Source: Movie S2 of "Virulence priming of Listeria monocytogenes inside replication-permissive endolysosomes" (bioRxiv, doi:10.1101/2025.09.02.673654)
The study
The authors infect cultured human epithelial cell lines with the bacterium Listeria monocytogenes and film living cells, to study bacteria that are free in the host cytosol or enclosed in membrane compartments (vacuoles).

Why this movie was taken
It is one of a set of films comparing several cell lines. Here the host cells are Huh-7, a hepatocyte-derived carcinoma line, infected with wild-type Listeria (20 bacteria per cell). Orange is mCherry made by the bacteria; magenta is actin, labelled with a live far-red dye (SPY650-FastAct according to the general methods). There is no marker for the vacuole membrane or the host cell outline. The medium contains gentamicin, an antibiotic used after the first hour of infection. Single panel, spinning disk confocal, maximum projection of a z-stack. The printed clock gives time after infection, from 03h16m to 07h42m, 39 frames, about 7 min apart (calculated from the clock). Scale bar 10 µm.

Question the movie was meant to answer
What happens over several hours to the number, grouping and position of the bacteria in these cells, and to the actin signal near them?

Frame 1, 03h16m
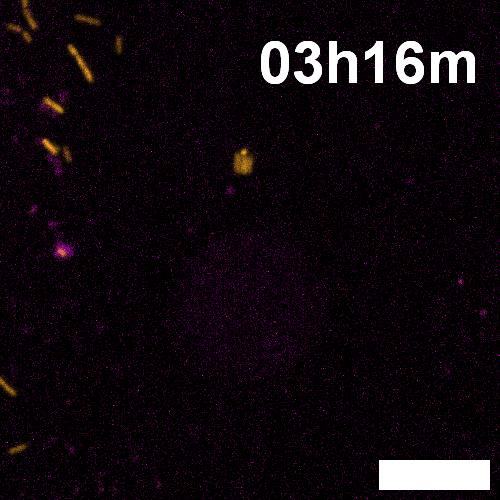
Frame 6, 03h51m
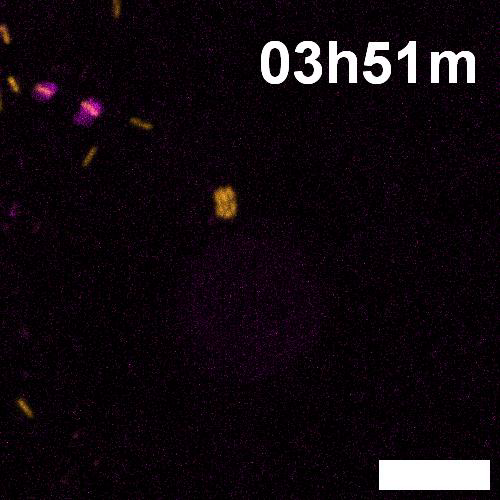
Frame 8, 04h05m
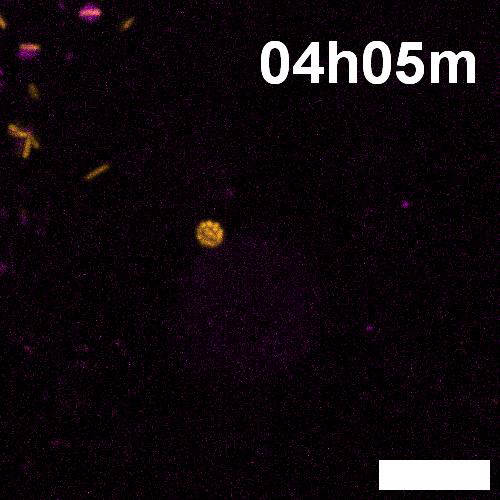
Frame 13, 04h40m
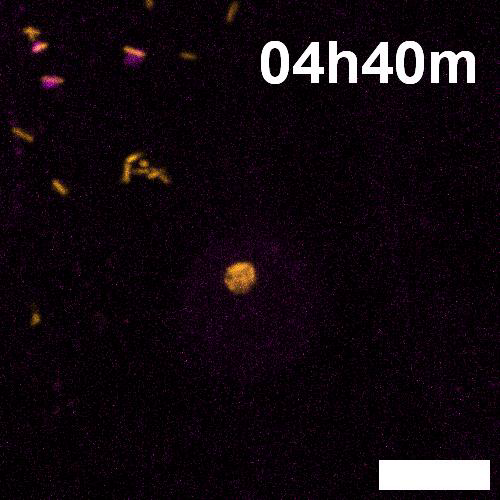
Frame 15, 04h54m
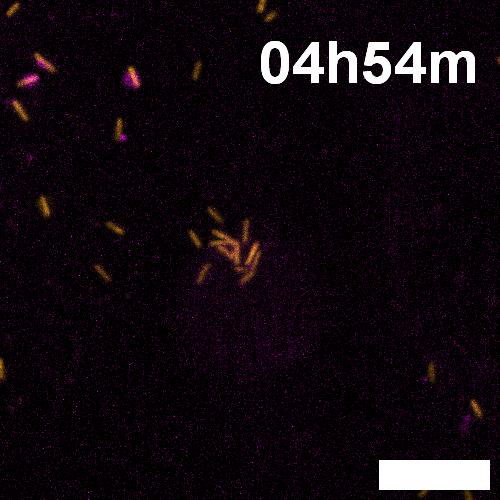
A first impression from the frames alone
Bacteria seem to grow faster inside the group than after they are free. Frames (earlier measurements): the group's mCherry rises nearly threefold in about 91 min, implying roughly 60 min per doubling if signal tracks biomass, faster than the 100 min quoted from one short interval. Visible rods then stay near 40 from 5h43m to 7h42m, and the best-followed long rod goes from about 3.6 to 6 µm in 98 min, implying about 130 min per doubling. Knowledge: the cytosol is usually the favourable niche. Inference: net growth may slow after release or late in infection, through gentamicin entry, nutrient limits, light damage or host defence. Rods leaving the field could mask growth.

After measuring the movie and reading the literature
Some freed Listeria barely grow; cause untested
In one film of infected liver-derived cells, a packed group of Listeria doubles about every 73 minutes, while four of the five free bacteria that could be followed later grew more slowly, but the film cannot show whether leaving the compartment, elapsed time or the choice of trackable bacteria explains this.

The claim that bacteria grow faster inside the group than after release cannot be settled here. The tests it needs, following all daughters in a larger field with light and gentamicin varied, cannot be run on these files. The comparison with other movies supports it in 1 of 3.

Listeria can multiply for hours in a leaky vacuole, the eSLAP, before reaching the cytosol. In this Huh-7 film one group's mCherry rises 2.79-fold in 91 min, a doubling time of 73 min (63-88). This is near the published 80 min and slower than the reader's 60. By area it is 96 min, so the rate is known only roughly.

After dispersal, the number of bacteria in view is flat from frame 22. They cross the edges freely, so a flat count does not mean growth has stopped. I therefore followed single rods. Of 5 usable tracks, 4 elongate more slowly than the group (0.82 doublings per hour): 0.56, 0.38, 0.34 and 0.00. The fifth, leaving the dispersing group, gives 0.77. The rod that does not grow is the clearest case. Its arrest is securely linked for 56 min and probable within a 133 min track that I joined by eye, where a competing rod was almost as close at one step. Its fluorescence falls, which bleaching or depth could also explain.

Much speaks against a general slowdown. Rods that move little and do not divide are the ones that can be tracked, which selects slow growers. Strict frame-pair rates, 0.42 early and 0.42 late, show no decline and their limits reach the group's range. In MCF-7 cells the order is reversed (group 0.41, free rods 0.95); LS174T is unclear; HCT 116 agrees. A possibly slow free HCT 116 rod before release would also argue against release as the trigger.

The source says growth in the two places is equal. Fig S1B shows this movie only to dispersal. The nearest paper opened, PMC7580998, measured 102 min in eSLAPs and 96 min in cytosol in LoVo cells. PMC11838505 reports cytosolic slowing around 11 h, attributed to nutrients.

What is seen: one group growing at an ordinary rate, then five free rods with unequal growth, one arrested. What is inferred: a subset slows with time, exaggerated by selection. What is untested: the cause, and whether release matters. It adds a small single-rod case to known late slowing, and does not show the vacuole is the better niche.

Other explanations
1) No change in average growth; rods leaving the field plus track selection. For: equal rates published; rod at 0.77/h; strict-pair upper limits of 0.74 and 0.93; S4 opposite; S3 unclear. Against: 4 of 5 tracks are slower, one at zero. Selection could produce this without any change in the mean. About 33%.
2) Release itself slows growth (cytosol worse than the vacuole). For: S1 has the same direction; A and C are slow within about an hour of release. Against: 0.77/h track right after release; pre-release free rods 1.05/h (n=9 only); S4 opposite; published equality. Time and release are confounded. About 8%.
3) The group's increase is mostly focus, orientation or projection. Against: area also rises, rods visibly accumulate, and signal just after release matches. Overlap in a maximum projection would hide mass, not add it. About 4%.
Which stress would slow growth cannot be separated here: no unlit or gentamicin-free control exists in the opened movies.

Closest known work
PMC7580998 (passages opened), nearest: the same laboratory's 2020 paper measured doubling of 102.2 +- 36.3 min in eSLAPs (n=18) and 96.3 +- 13.0 min in the cytosol (n=7) in LoVo cells, i.e. equal. Same comparison, larger sample, 3D segmentation; differs in cell line and gives population volumes, not single rods after release.
PMC11838505 (passages opened): in A431D cells cytosolic Lm doubles in ~80 min and slows around 11 h, attributed mainly to nutrient limitation; gentamicin 20 ug/mL. Same kind of late slowing; differs in being later, whole foci, another cell line.
Search listing only, not opened: PMC9584327 (elongated spxA1 mutant in the cytosol; here wild type), PMC5708623 (vacuolar persistence over days), PMC3882239 and PMC3374820 (Salmonella niches).
Left as new: single-rod differences in elongation before 8 h, 5 rods, one movie, cause unknown.

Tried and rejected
Strict linking gave two tracks, 0.31 +- 0.09 and 0.32 +- 0.16 (these are parts of B and E). A seeded tracker lost rods after frame 27. Looser linking also returned -0.18 (frames 14-19, left edge, near release), -0.01 (frames 30-38, left edge; another rod meets it, identity uncertain) and 0.72 +- 0.26 (C, frames 29-35 only); the first two are not counted, the third lies within C's full track. S1 free rods at 0.19 (frames 7-18), 0.12 and 0.06 and an S3 rod at 0.08 were slow, also before or during group growth, but short or ambiguous in identity; an S4 rod gave 0.63 +- 0.33. If the S1 rod at 0.19 is one bacterium, slow free rods exist before release, against release as cause. Field totals rejected because of edge crossing. S4 group 2 rejected because it disperses. The group's half-to-half change rejected because orientation changes.

